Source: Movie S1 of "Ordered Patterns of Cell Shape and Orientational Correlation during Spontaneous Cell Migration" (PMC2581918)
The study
The authors film single Dictyostelium discoideum cells moving without any chemoattractant, in the vegetative (growth-stage) or starved state, and measure how the cell outline and the cell's position change over time. They also compare wild-type cells with cells lacking PTEN or PI3-kinase activity.

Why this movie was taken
It is one of the example recordings of untreated wild-type cells, here a vegetative one (AX-2 strain). Cells grown in rich medium were put in phosphate buffer at low density and left 30 min to settle on a 1.5% agar surface, at about 22 °C. Single panel, phase contrast, 20x objective; there is no fluorescent marker, so brightness does not report any protein. The paper states 1 frame per second for 500–600 s; the file has 600 frames but only about 300 distinct ones, so the exact interval in this file is unsure. No clock or scale bar is seen in the frames supplied.

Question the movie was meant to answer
How does the outline of a single vegetative cell change over several minutes without external stimuli, and is there any regularity in those changes?

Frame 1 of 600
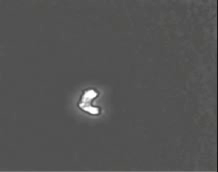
A lone vegetative *Dictyostelium* amoeba sits on agar with no neighbour in view and no added attractant, so any shape change and direction it shows must come mainly from within. From other work, such a cell moves by Arp2/3-driven branching of actin under the membrane, which pushes out pseudopods, while myosin II in the cortex contracts the sides and rear and pulls in losing protrusions. Ras, PI3-kinase and PTEN form patches on the membrane that can switch on spontaneously and bias where actin assembles. Growth-stage cells are usually less polarised than starved ones, with several fronts competing for a shared supply of actin, membrane and tension. The recording asks whether that competition is random or gives the outline some order in time.

At the start the cell is already spread and asymmetric: two broad, blunt lobes diverge from a narrower middle, with a smooth, deep notch between them and an angular corner on the opposite side. This probably represents two rival pseudopods with contracted cortex at the corner, but one frame cannot tell an extending lobe from a retracting one, nor give a direction of travel. Phase contrast shows the outline well, but not where actin, myosin or the nucleus lie.

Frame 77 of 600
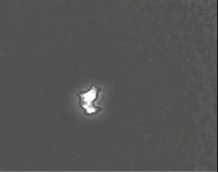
The cell is moving its cytoplasm between rival protrusions rather than travelling: its outline is reworked while its centre stays almost in place. One of the two original lobes is favoured, pushing its far end outward and splitting into two small points by this frame, and the shoulder on its outer flank sharpens into a pointed projection. Actin assembly at several separate sites probably drives these points.

The other lobe loses its contest in steps. Its blunt end first forks into two short prongs, then rounds off, and only then tapers to a thin spike as its thick part shrinks back toward the body. The tip moves little meanwhile, as expected if a patch of membrane still adheres to the agar while cortical tension, probably from myosin II, draws cytoplasm out. The old angular corner blunts early, and the notch persists.

Dark patches appear along the outer side of the narrow middle. They could be filling contractile vacuoles or thinned cytoplasm; phase contrast cannot tell which.

This supports the earlier reading of competing fronts, with one now favoured but none yet dominant. One partial exchange cannot show whether it recurs regularly.

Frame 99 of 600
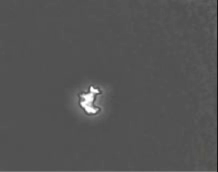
The cell shifts cytoplasm out of its middle and into both ends, so neither front wins. The losing lobe recovers: its adhering spike refills along its length into a thick, blunt lobe while its tip hardly moves. The spike was probably still attached to the agar and could be reused, either by renewed actin assembly there or by cytoplasm pushed in as cortex contracted elsewhere.

At the opposite end, the two points fill with cytoplasm and become the corners of one head, with a dip still between them and little advance. The membrane between this head and the pointed flank projection draws inward first, leaving a neck, and the flank point then blunts. Cortical contraction there, probably by myosin II, would squeeze cytoplasm toward the ends.

The dark patches on the body's outer side run together into one rounder patch below the flank point. Contractile vacuoles fusing as they fill could look like this, as could a patch of thin cytoplasm.

The cell is now a C shape stretched between two opposed lobes around the persistent notch, with almost no net travel. Both ends filling together hints at an elongation axis, but one episode does not show regularity.

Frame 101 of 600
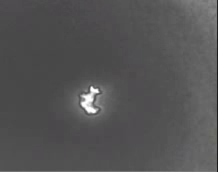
The cell holds its C shape over these two frames: both lobes, the two-cornered head, the neck, the blunted flank point, the dark patch beside it and the notch stay in place, and the cell does not travel. That fits the system's pace, because this interval spans at most a couple of seconds, while in other work starved *Dictyostelium* pseudopods grow for about 13 seconds on average and a new one starts about every 15 (PMC2668753). Actin assembly and cortical contraction probably continue underneath, but they move the edge too little to see here, so the stillness is not evidence of a pause or of balanced forces. The brighter background beyond the cell is a change in illumination or encoding, not a neighbour or stimulus arriving.

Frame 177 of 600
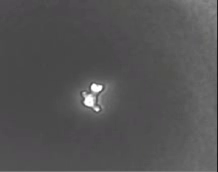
The cell is drawing its middle into a compact body and pushing cytoplasm into its two ends again, now favouring the head. The head first rounds into a knob, then spreads and splits again into two corners, ending larger and slightly farther out. Renewed actin assembly at two sites in one front probably drives this split, while contracting cortex pulls in the body's outer side and lower edge. The outline shifts toward the head by about an eighth of a cell length, a weak sign of polarity.

The opposite lobe thins to a spike again, which flares into a thin, dark paddle reaching a little farther out. Bright cytoplasm then fills the paddle into a small knob on a narrow neck, and the knob shrinks back. A thin, actin-built sheet followed by organelles would give this order. The flank point also grows into a slender, bead-tipped projection before shortening. These repeats hint that some sites are reused, but do not establish a period.

The dark patch at the body's outer edge elongates inward and then disappears almost from one frame to the next, with little change of outline. Later a rounder dark area forms inside the body and also vanishes within a few frames. Slow growth and sudden loss fit contractile vacuoles filling and discharging in dilute buffer, though unlabelled contrast cannot prove it.

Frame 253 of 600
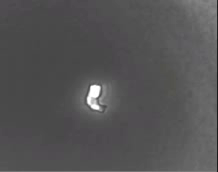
The cell gives up its third protrusion and becomes a simpler two-ended shape, so the rivalry is now mainly between two opposed fronts. The flank projection blunts, then is absorbed quickly into the body, which rounds up for a time. Cortical tension, probably from myosin II, could drive this retraction once local actin assembly stopped. The body then thins as both ends fill, repeating the earlier exchange. The head rounds off its two corners, briefly regrows a smaller pair, and then spreads into a broad block that erases the neck on its outer side.

The opposite lobe forks at its tip, refills and closes the fork, then sends out a second, thin and dark forked edge past the notch. That weakens my earlier reading of a fixed, adhering tip: the site can also extend, probably with renewed actin assembly. Repeated filling of both ends along nearly the same direction supports a lasting elongation axis but not a measured period, and the cell barely travels.

A small, round dark spot appears where the flank projection was taken in, moves into the body, persists and then vanishes within a few frames. Its recurrence and sudden loss fit contractile vacuole cycling, though unlabelled contrast cannot confirm it.

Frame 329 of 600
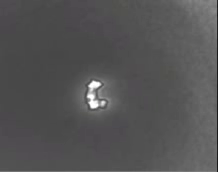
The cell stretches along its head-to-base axis again, and a square base now joins the side tip as a rival at the lobe end. The head splits into two corners once more, then flares sideways and moves slightly outward while the region behind it narrows. Actin assembly probably shifts to the two edges of this front rather than staying at its centre.

At the opposite end, cytoplasm collects at the lobe's base, making a blunt, square end, while the side tip first dims and shrinks to a thin, dark paddle. Late in the interval the paddle pushes out a little and bright cytoplasm then fills it quickly into a rounded knob on a narrow neck, much as it did before. A thin sheet coming first fits an actin-built front better than a pressure-driven bleb, but neither can be confirmed without an actin marker.

The mid-body rounds up, then thins as both ends enlarge, repeating the earlier exchange. Recurrent splitting and filling at the same sites strengthens the case for order in space. The base draws in only slightly, giving little net travel toward the head.

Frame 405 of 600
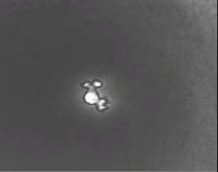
The cell draws its mass out of the head into a compact body, with the side lobe briefly the favoured front. The head's split now goes much further than before: its centre empties and draws in, leaving two thin arms on a narrow stalk. The inner arm, on the notch side, refills first and the outer one later, with little advance. Cortical contraction probably drained the head while the arm tips stayed attached, as the side tip seemed to do earlier.

The square base is absorbed as the side lobe swells and moves outward. The base was therefore a transient store of cytoplasm rather than a lasting front, and the side tip is the real rival to the head. The lobe then forks at its outer edge and thins between and within the prongs, so by this frame much of its cytoplasm is back in the round body. Actin assembly has probably divided between the sides of this lobe, as it did in the head.

Both ends fork, but the head does so well before the side lobe. The body rounds up and the C opens toward a straighter shape. Because the side tip has replaced the base, the cell's long axis turns by about 20°, its first clear turn, with little net travel.

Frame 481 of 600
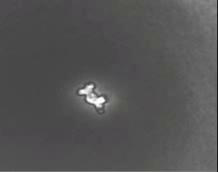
The cell closes the fork at each end, stretches, then forks both again, so the two ends keep sharing cytoplasm and neither wins. The side lobe's fork fills first. The head's outer arm then swells as its inner arm drains, and both join into one broad front while the stalk shortens. The round body empties into both ends, so the shift toward body and side lobe was brief. Cortical tension, probably from myosin II, may drive this flow while actin assembly rebuilds the fronts.

The side lobe spreads and begins to divide before the head splits again, the reverse of last time, which argues against a fixed order between the ends. The head's outer arm now pushes outward. The side lobe's far tip advances a little, then narrows and darkens with little retraction, probably draining while still attached, though a thin, organelle-poor pseudopod could look similar.

Repeated two-ended splitting supports recurring geometry; its period remains unmeasured, and net travel is small.

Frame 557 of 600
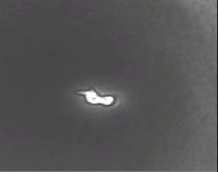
The cell resolves its double fork into one axis, with a blunt front in the side lobe and a tapering head that now resembles a rear. The side lobe's far tip retracts first, while a new thin, darker protrusion extends beside it. Bright cytoplasm then fills that protrusion, whose edge forks briefly before the lobe rounds and advances. This order suggests that actin assembly pushed out a thin pseudopod before organelles followed, and the retraction supports my earlier reading that the far tip was draining.

The head's inner arm drains next and shrinks to a nub. Its outer arm thins into a spike whose tip reaches slightly farther out at the end, so it is not simply a retracting tail; it may be an attached strand or a filopodium-like extension.

Each end has kept the prong on the same rotational side, so the long axis turns by almost 30° and the cell becomes its longest and narrowest so far. Head cytoplasm probably moves into the body and lobe under myosin II tension. Cell mass shifts toward the side lobe, the clearest polarity so far, but too late to show persistence. The faint arc ahead is probably an optical halo, not the leading membrane.

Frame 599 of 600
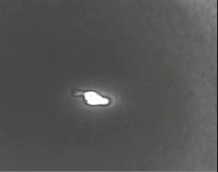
The cell abandons its brief polarity: the side lobe gives way, the body fills, and the thin head strand spreads at its tip. The head's inner nub is absorbed first. The outer spike then dims and flares at its end into a small, dark-edged paddle that reaches slightly farther out, while little bright cytoplasm enters it. This fits a thin pseudopod in which actin assembly precedes organelles, as the side lobe seemed to do earlier, though a draining strand still attached to the agar could look similar. My earlier reading of the head as a rear was therefore premature.

Meanwhile the side lobe briefly grows a corner, then narrows and draws back, and its waist fills, probably as cortical tension returns cytoplasm to the body. The dark spot in the body fades again, consistent with contractile vacuole cycling.

Over the movie, the cell repeatedly elongates, forks and exchanges mass between opposed ends, ending only about a fifth of a cell length from where it started. Its long axis holds for about the first half, then turns by some 65–70° in one direction, with both ends turning together. That is order in space; the elongation itself shows no clear period.

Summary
This lone growth-stage *Dictyostelium* amoeba repeatedly remodels itself while staying nearly in place: it ends about a fifth of a cell length from its start and never strays beyond about a third. Known mechanisms suggest that actin assembly builds rival fronts while myosin II-driven cortical tension returns cytoplasm, but neither protein is visible here. At frame 1 the cell is a C with two lobes. By frame 101 it has a two-cornered head, a flank projection and an opposite lobe. It absorbs the flank by frame 253, when a blunt head and side tip remain. The head splits again by 329, and by 405 both ends are forked and drained into a round body. Both ends are forked again at 481. At 557 the cell is at its most elongated and the side lobe briefly leads, but by 599 the body has refilled and the head is a thin strand with a flared tip. Cytoplasm moves repeatedly between body and ends, as expected if several fronts share limited resources. Frames cannot be converted safely to seconds, because the file's interval is uncertain.

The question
The outline changes continually, but with order in space. Two protruding regions lie on roughly opposite sides of the cell for most of the movie, and outline extension at one angle goes with extension opposite and withdrawal at right angles to it. The long axis holds within roughly 15–20° until about frame 329. It then turns in one direction by some 65–70° by 557 and stays there to 599, with both ends turning in the same sense, while the cell becomes about twice as elongated. This looks like a lasting elongation axis that later rotates slowly. A fixed period is not shown: the length-to-width ratio rises and falls, but no more regularly than random drift, and only a strong rhythm would have been detected in so few cycles. Either end may fork first. A PTEN-null growth-stage cell in the same study (Movie S7) looks broad and angular, with short points around its outline rather than two drawn-out lobes, but any elongated cell gives some opposite-end correlation, so one cell of each kind cannot prove that the order depends on PTEN.

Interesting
First, the turn comes from choosing between prongs. The side tip replaces the square base (329–350), a new lobe front replaces the far tip (486–510), and the head keeps its outer arm as its inner arm drains (about 415–435 and 520–557). Each choice turns the axis the same way (moderate confidence in the pattern, low in any cause). In other work on starved cells, only about 10% of pseudopod splits give two equal prongs, one of which retracts (PMC2668753). Follow many cells with a Ras or PIP3 reporter to ask whether the surviving prong is chosen in advance.

Second, thin, dark-edged protrusions often come before bright cytoplasm at the lobe end (about 122–150, 316–334 and 491–536); the paddle at 599 has not filled, and the dark far tip at 481 retracts instead. Actin may push out an organelle-poor front before organelles follow, but drained, attached membrane could look similar (moderate confidence). Image LifeAct with a cytosolic marker. The side tip's reuse, especially before 253, may also reflect persistent adhesion (low confidence, since the tip moves and extends). Test this with paxillin or talin reporters and talin-null cells.

Third, dark spots grow in the body and then disappear quickly, near frames 119, 167, 235, 496 and 592; the first goes almost within one frame with little change of outline. They may be contractile vacuoles expelling water (moderate confidence, since thickness changes could mimic them). Other work in water saw single vacuoles fill and empty over tens of seconds to about two minutes (PMC7262877). Label with dajumin-GFP, vary osmolarity, and ask whether discharge coincides with shape changes.

